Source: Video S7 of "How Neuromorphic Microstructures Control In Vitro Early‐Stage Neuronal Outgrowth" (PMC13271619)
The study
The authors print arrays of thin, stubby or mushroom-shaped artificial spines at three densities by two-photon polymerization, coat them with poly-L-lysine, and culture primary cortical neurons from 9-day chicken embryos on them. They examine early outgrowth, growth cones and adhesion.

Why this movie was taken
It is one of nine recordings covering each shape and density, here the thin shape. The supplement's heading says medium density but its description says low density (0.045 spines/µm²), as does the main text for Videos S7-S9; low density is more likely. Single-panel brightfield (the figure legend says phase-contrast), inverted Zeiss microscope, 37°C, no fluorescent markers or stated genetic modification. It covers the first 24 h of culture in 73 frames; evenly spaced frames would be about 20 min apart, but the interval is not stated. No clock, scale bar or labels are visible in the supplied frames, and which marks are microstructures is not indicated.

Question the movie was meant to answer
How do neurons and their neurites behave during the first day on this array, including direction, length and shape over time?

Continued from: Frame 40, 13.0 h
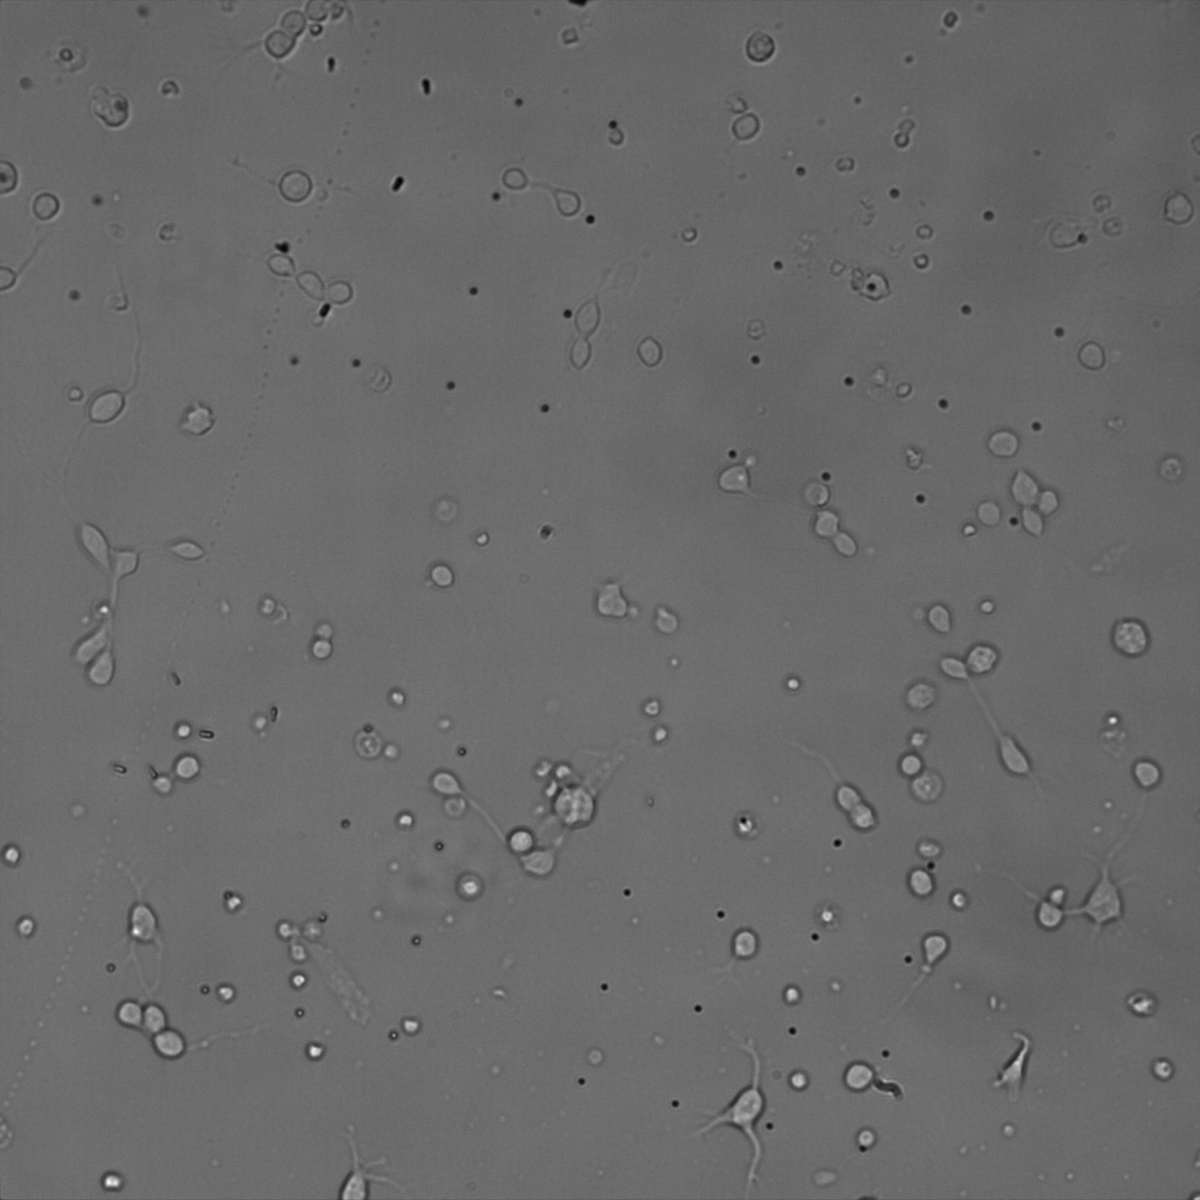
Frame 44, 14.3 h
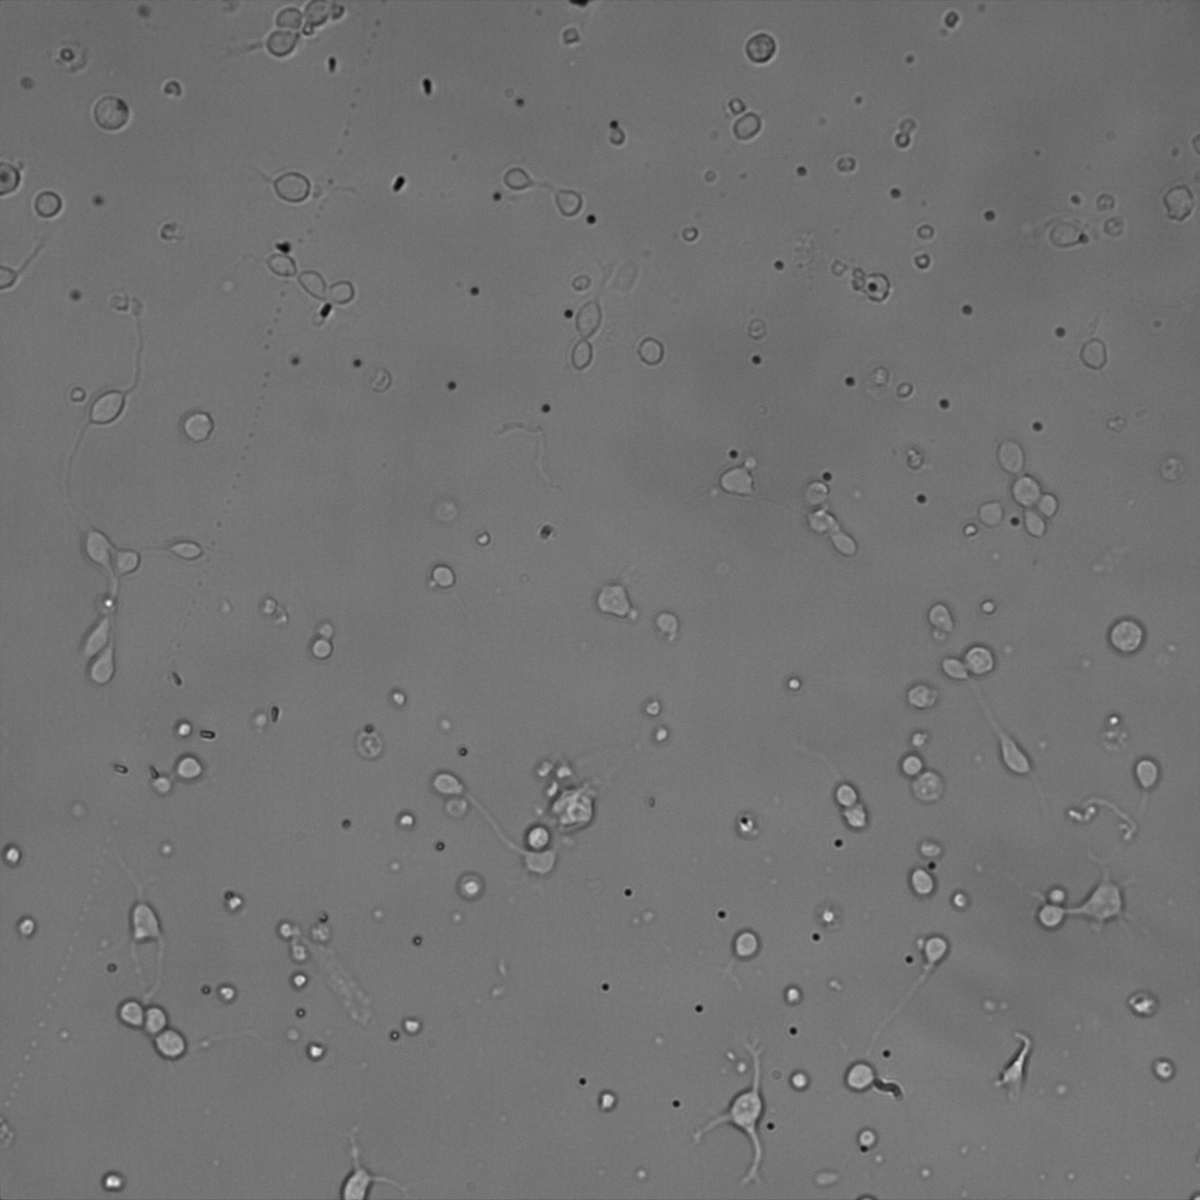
The neurons keep trading links, and contact has not yet secured them. The multipolar cell at the lower right kept its link to the round cell above until 14.0 h, although thinner, then lost it from view within 20 minutes. The upper cell now shows only a short process. Failure under tension could have left this stub, but a loose strand is drifting through the gap in this frame and may have pulled or hidden the link. The teardrop neuron to its left has meanwhile extended its neurite to a round cell below, mostly after 13.7 h, consistent with an advancing growth cone. That neurite passes close to one dark dot without stopping or turning there and ends on the cell.

The teardrop neuron right of centre keeps its fine process to the neighbouring group. A round cell near the right cluster elongated until it touched its neighbour, and another near the right edge began a neurite toward a small body. The large central cell turned ragged by 13.3 h, strengthening the case for death.

No new process evidently follows the rows of dots.

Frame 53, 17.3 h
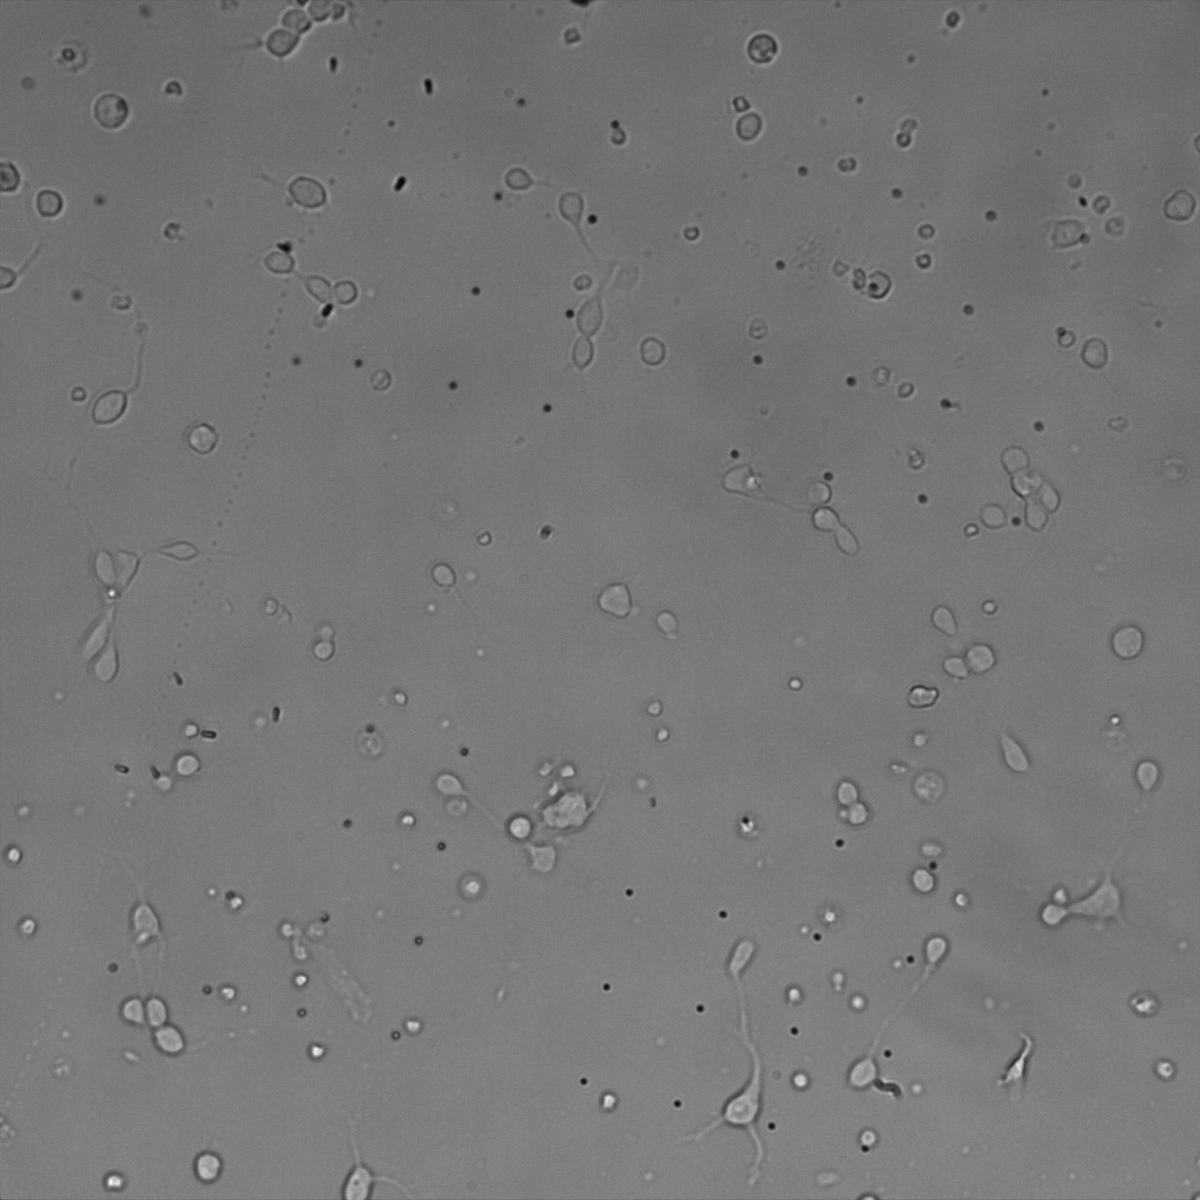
The neurons are still making new contacts, and some of these now reshape the cells they join. The lower multipolar cell connected its upper arm to a round cell about four soma diameters away, mostly between 14.7 and 16.0 h. That cell then became spindle-shaped along the link, which persists. Both probably contributed growth, since the round cell already had a short process, and tension across new adhesions could explain its stretching. The round target of the lower-right teardrop neuron has likewise become pointed toward its neurite.

The right-hand multipolar cell is linked to its upper partner again from about 15.3 h, so that loss was temporary. At the left hub, the upper soma moved down by about its own width between 14.3 and 15.0 h and now sits beside its neighbour, while the long link above it has thinned and carries a side branch. The spindle neuron on the right also keeps a faint link to its pair.

One granular cell beside the right cluster broke into coarse fragments at 15.7 to 16.3 h and then condensed, so it is probably dying. In the upper centre, a paired soma has extended a neurite downward toward another group. None of these processes clearly follows the dots.

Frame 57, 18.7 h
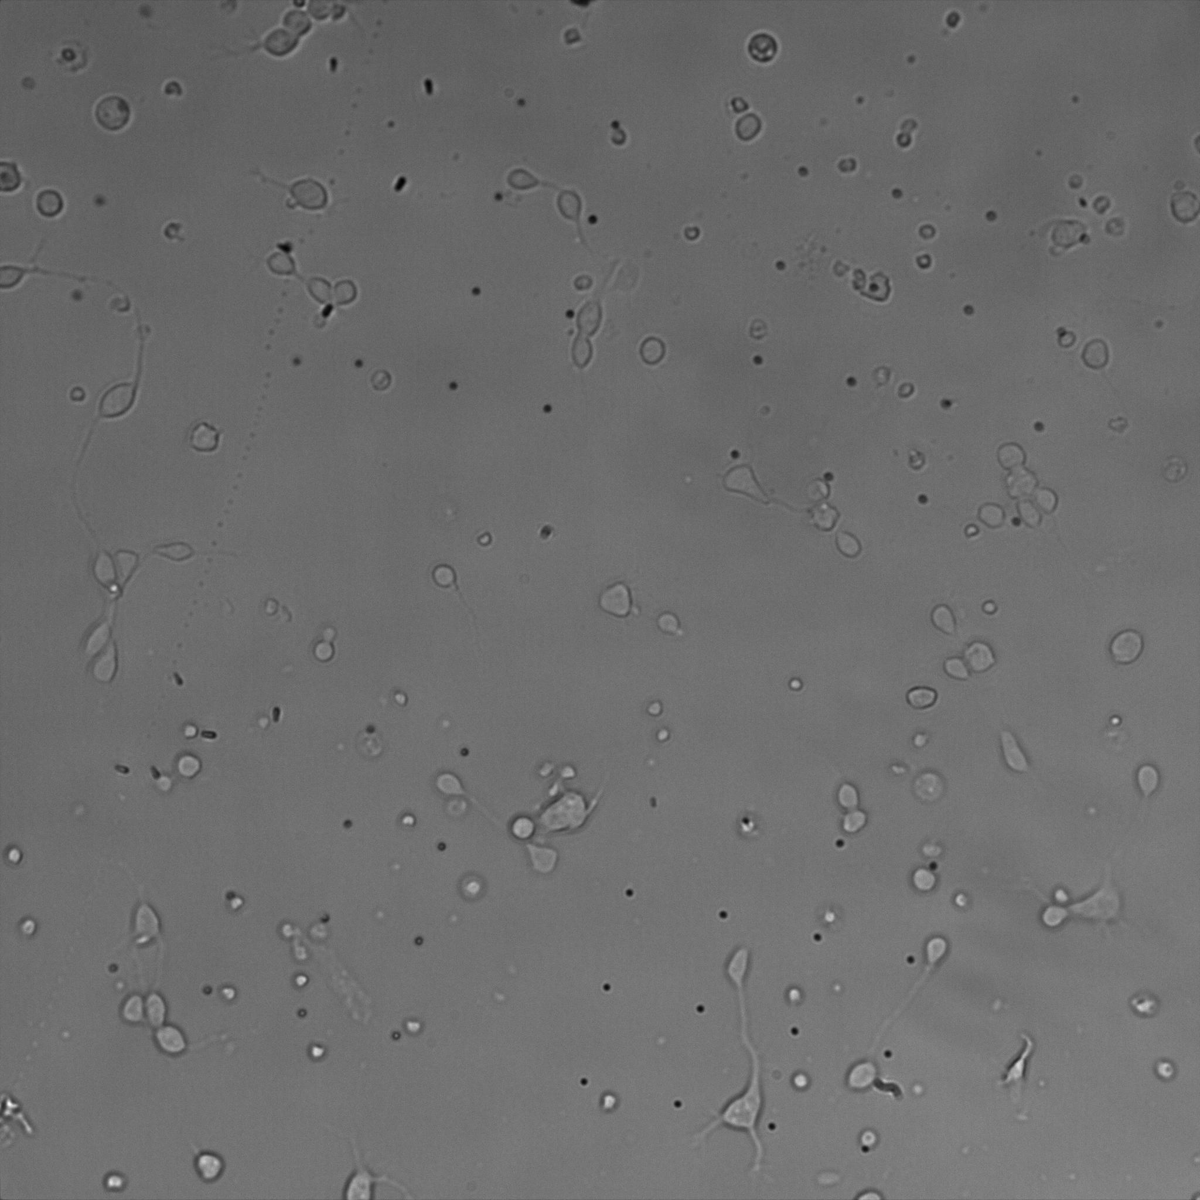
The neurons on the left are joining into a longer chain, partly by linking processes already in place. After 18.0 h a left-edge neuron sends a neurite inward to a small body that already lies on the hub's upper route. A strand from that body was already pointing back toward it, so fusion of two routes could explain the speed. The hub's upper link, faint until 18.3 h, is now a distinct bowed neurite and the side branch at its bend is no longer visible. The upper soma has become pointed at both ends, as adhesion and tension there would produce. Some of the link's sharper contrast may be focus, which also changed here.

Several round cells have turned angular with short spikes, probably actin-driven sprouting, though blebbing is possible. In the right cluster the cell that migrated in earlier shows a fine process running back along roughly its old trail. The lower multipolar cell keeps its upper link while its free arms shorten slightly, consistent with stabilisation by contact. The large central cell looks smoother, which weakens my inference of death. No new neurite clearly follows the dots.

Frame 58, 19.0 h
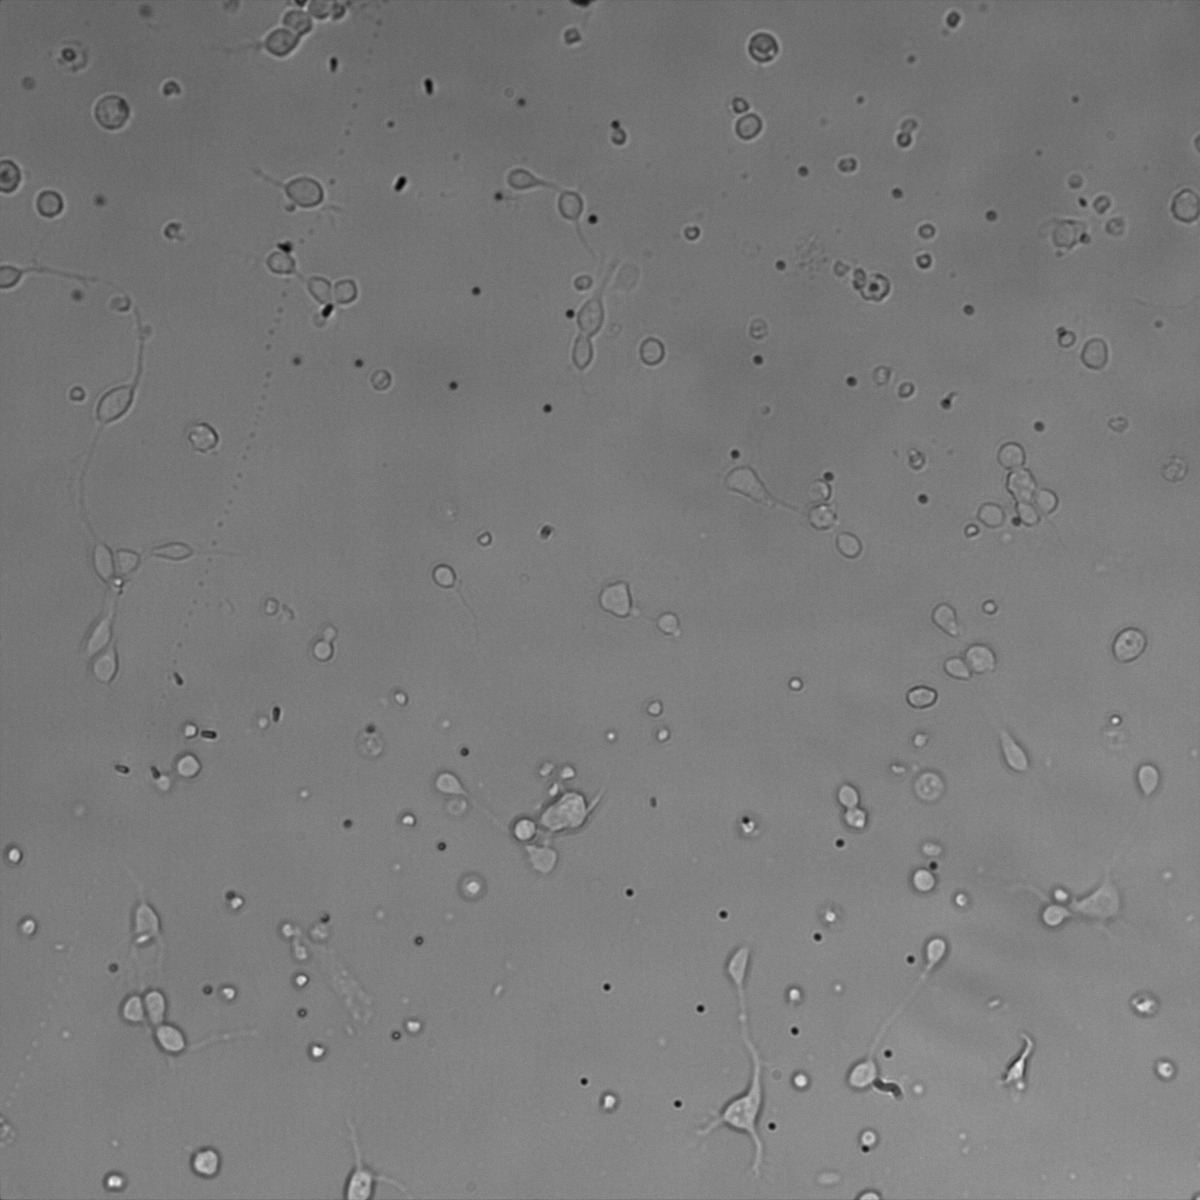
The neurons are mostly holding existing contacts, while short protrusions come and go quickly. The spindle neuron on the right remains joined to the neighbouring group by a fine process. Above it, a teardrop cell's tip now appears to reach a round neighbour by a thin strand, consistent with filopodial contact.

The recently spiky cells have changed outline within 20 minutes. The one beside the teardrop neuron right of centre has lost its sharpest points but stays lobed, and one in the upper left is no smoother, only differently shaped. Outlines this changeable suggest blebs or short-lived actin protrusions more than the committed sprouts I favoured earlier. Farther up, a cell that already has one process shows a short tuft more clearly on the opposite side.

The left chain persists with its connecting neurite slightly less bowed, too small a change to infer tension. The long lower links also hold, and no growth evidently follows the dots. Brightness and focus shifted in this interval, so I do not read fainter neurites as retraction.

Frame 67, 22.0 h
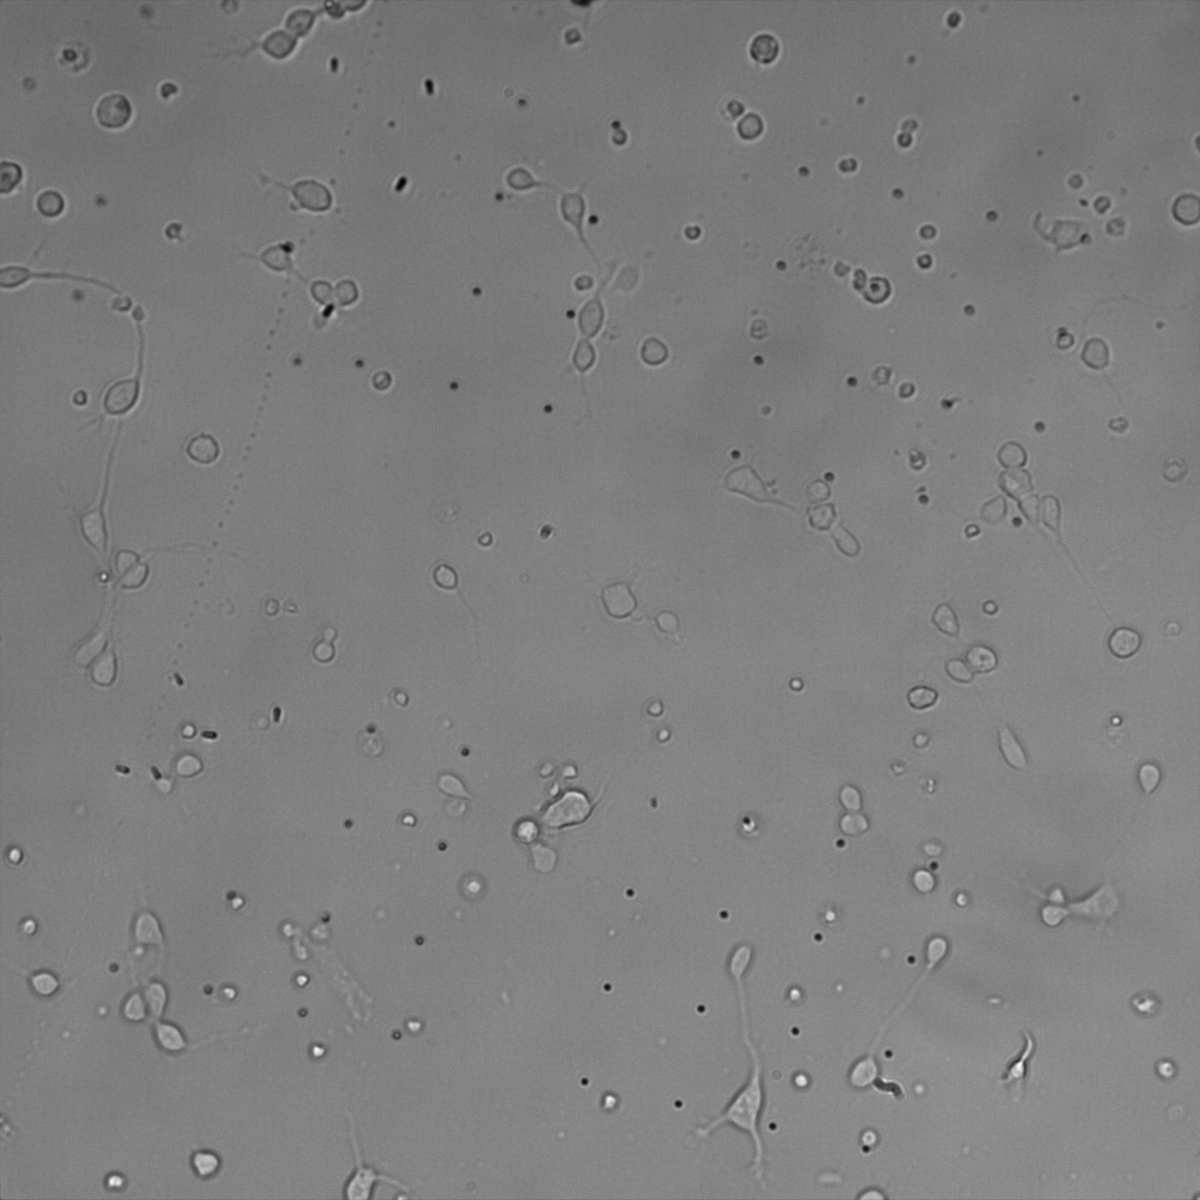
Somata are redistributing along the left chain while several neurons extend neurites. The upper soma of the left hub reversed its earlier direction, moving about one soma length up the chain and becoming triangular as its bowed link straightened, mostly by 20.7 h. The cells at both ends of the chain stayed put, so this is a soma pulled along a taut link and not a shortening of the whole chain, and it now supports actomyosin tension. The spindle neuron beside it also shifted about one soma length into the hub, leaving a thin trailing process, consistent with somal translocation.

In the right cluster, the cell with the fine process turned teardrop-shaped by 20.0 h, and its neurite then advanced steadily beyond the old trail to near a round cell below, as an active growth cone would. Above it, a neuron that already had one neurite became bipolar; its upper process may join an existing strand. A cell that landed at the lower left by 20.3 h already has fine processes.

The teardrop neuron by the central cluster and the right-hand spindle keep very faint links. The hub's trailing process crosses the irregular dotted line without turning, and no neurite tracks the dots.

